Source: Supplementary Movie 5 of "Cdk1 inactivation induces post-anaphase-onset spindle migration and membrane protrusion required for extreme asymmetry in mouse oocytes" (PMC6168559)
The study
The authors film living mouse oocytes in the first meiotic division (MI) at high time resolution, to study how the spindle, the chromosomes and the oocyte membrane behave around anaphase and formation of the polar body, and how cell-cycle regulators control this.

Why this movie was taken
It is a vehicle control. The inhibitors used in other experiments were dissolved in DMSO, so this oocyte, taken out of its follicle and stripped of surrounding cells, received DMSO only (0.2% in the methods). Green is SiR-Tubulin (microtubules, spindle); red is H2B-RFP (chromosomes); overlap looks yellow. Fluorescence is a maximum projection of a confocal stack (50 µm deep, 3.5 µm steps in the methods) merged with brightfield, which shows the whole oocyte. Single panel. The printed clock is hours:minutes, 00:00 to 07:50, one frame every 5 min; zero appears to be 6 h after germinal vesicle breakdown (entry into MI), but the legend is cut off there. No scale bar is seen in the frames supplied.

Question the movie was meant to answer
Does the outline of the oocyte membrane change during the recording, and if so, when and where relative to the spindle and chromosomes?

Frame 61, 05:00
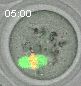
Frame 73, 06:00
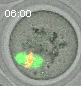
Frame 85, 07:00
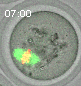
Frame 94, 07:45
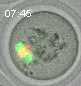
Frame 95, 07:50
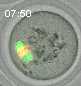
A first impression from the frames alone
A long-held, cortex-pointing spindle lets go and turns nearly parallel to the membrane, the wrong way for polar body extrusion. Frames: the leading pole stayed close to the cortex until about 07:00. By 07:50 the spindle has swung toward the tangent of the cell edge, that pole has backed away, and the chromosomes lie beside the membrane rather than behind a pole. Established: a first polar body normally forms over a spindle aimed roughly perpendicular to the cortex. Inference: the pole may have lost a tether or actin support, or cortical flow may now act on the spindle's side. A parallel spindle with chromosomes near the cortex resembles metaphase II geometry, but homologs are still together. Tilt in depth may exaggerate the turn.

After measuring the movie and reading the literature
Stalled egg-cell spindle swings sideways beneath the membrane
In a mouse egg cell that did not divide while filmed, the spindle crept along the cell edge for hours and in the last 50 minutes turned, as seen from above, further towards side-on to the membrane, probably tipping in depth as well, much as the paper already describes for a sister movie.

The test that would settle this, 3D pole positions, cannot be run on a projected movie. What follows is projected geometry in one oocyte, with one comparable oocyte beside it.

A mouse oocyte normally brings its first meiotic spindle to the cortex pole-first and divides. This DMSO control does not divide while filmed. In frames 85-95 the angle between spindle axis and local radius rises from 53 to 68 deg (71 in the last frame; noise about 1 deg), and the leading pole backs from 4.7 to 8.1 px from the outline. The outline holds, and granules turn by only 1 deg in a test that recovers injected rotations of 15 and 33 deg.

Several measurements go against the reader's account. The spindle was oblique throughout, not cortex-pointing. Its axis had been turning for hours, 116 deg in all, mostly by sliding round the cell edge. The chromosomes did not approach the membrane during the swing. The end state is oblique. Projected length drops 24%, and that drop starts before the turn, while the angle is still falling slightly. Depth tilt of about 40-46 deg, or real shortening, therefore came first, and for some depths the true angle to the cortex need not have changed.

The best comparison is the untreated stalled control, Movie 4. Its spindle turns from 27 to 87 deg, the leading pole withdraws from 3.1 to 8.8 px, and it then lies side-on for over two hours with little change in length. So 2 of 2 stalled oocytes examined turn, and 1 of the 2 reaches side-on; both were picked by the authors from 25 per group. Movies 8 and 1, which divide on time, show no such turn; Movie 1 becomes more pole-first. However, Movie 31 stands at 63-73 deg just before its anaphase, so a side-on posture is not peculiar to stalling.

'The wrong way for polar body extrusion' is too strong. Fig. 8 plots a substantial minority of non-perpendicular spindles at anaphase onset; one example cleaves near-symmetrically, another forms a polar body.

The authors already state the rotation for Movie 4, call Movie 5 identical, and picture both in Supplementary Fig. 3, whose Movie 5 row seems to stop before the last swing. The nearest independent case is meiosis II, where spindles lie side-on and can spin round the periphery when PLK1 is inhibited.

Seen: a projected turn, pole withdrawal and shortening. Untested: the 3D angle, and any cause, whether tether, actin, flow or chromosome attraction. What remains new is a measurement, not a phenomenon.

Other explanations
1. Depth tilt at a constant 3D angle to the cortex. For: 24% projected shortening, beginning before the turn. With the centre at mid-depth, the 3D angle goes 57 to 75 deg; with an unknown depth offset of 10-20 px some sign choices leave it almost unchanged (46 to 47-51, 80 to 78). Against: the axis also turns 33 deg in-plane, and Movie 4 reaches side-on. About 25% as sole explanation of frames 85-95.
2. True shortening or partial collapse of the spindle. For: length, area and summed green fall. Against: half-spindle mean intensity falls little (96.8 to 92.3; 90.8 to 83.0, display-saturated) and it stays bipolar. About 15%; may coexist.
3. Part of the spindle leaves the 50 um stack set around its starting depth (Methods). Against: both halves shorten together. About 10%; may coexist.
4. Whole-oocyte rotation or drift. Against: granules away from the spindle shift best by 1 deg in frames 85-95; the same test recovers injected rotations of 15 and 33 deg to within 1-2 deg. Under 5%.
5. Loss of a pole tether or actin support. For: pole gap steady, then rises. Against: the axis was already rotating for hours. Not testable here. About 10%.
6. Chromosome-driven cortical attraction of the metaphase II kind. For: Movie 4's end state. Against: chromosomes did not approach the membrane during Movie 5's swing. Not testable here.

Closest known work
Nearest: PMC6168559 (source; opened). Same: a metaphase I spindle rotating at the cortex without anaphase, stated for the paired control Movie 4 and pictured in Supplementary Fig. 3. Left as new: only numbers for the turn (angles, pole gaps, shortening) and the last 50 min of Movie 5, which is not mentioned.
PMC8448345 (opened at passages): metaphase II spindles kept parallel to the cortex; in PLK1-inhibited activated eggs 10 of 35 spindles spin around the cell periphery. Same: side-on posture, travel round the edge. Differs: meiosis II, after activation, inhibitor.
PMC3179692 (opened at passages): parallel metaphase II spindle turns perpendicular after activation. Differs: opposite direction, meiosis II.
PMC9993042 (opened at passages): in meiosis I cortical actin is restricted over the proximal pole, in meiosis II it is broad over the parallel spindle. Relevant to mechanism; no metaphase I rotation found in the passages searched.
Search results only, not opened: PMC6959240, PMC3072972.

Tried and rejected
Rejected: drift or outline change; duplicated frames; threshold artefact; whole-cell rotation, with injected-rotation positive controls passed; clipping of one pole; chromosomes approaching the membrane in frames 85-95. Not rejectable: depth tilt as sole cause. Not usable: raw intensities, because the green display is saturated; radius angle for Movie 1 before frame 18, because the spindle is central; Movie 33 angle (65-79 deg in 3 frames), because the circle fit shifts. Seven main searches on metaphase I rotation, parallel orientation, arrest, Arp2/3, streaming or actin pushing and one more showed no other paper describing it in the titles and openings returned; coverage is incomplete.

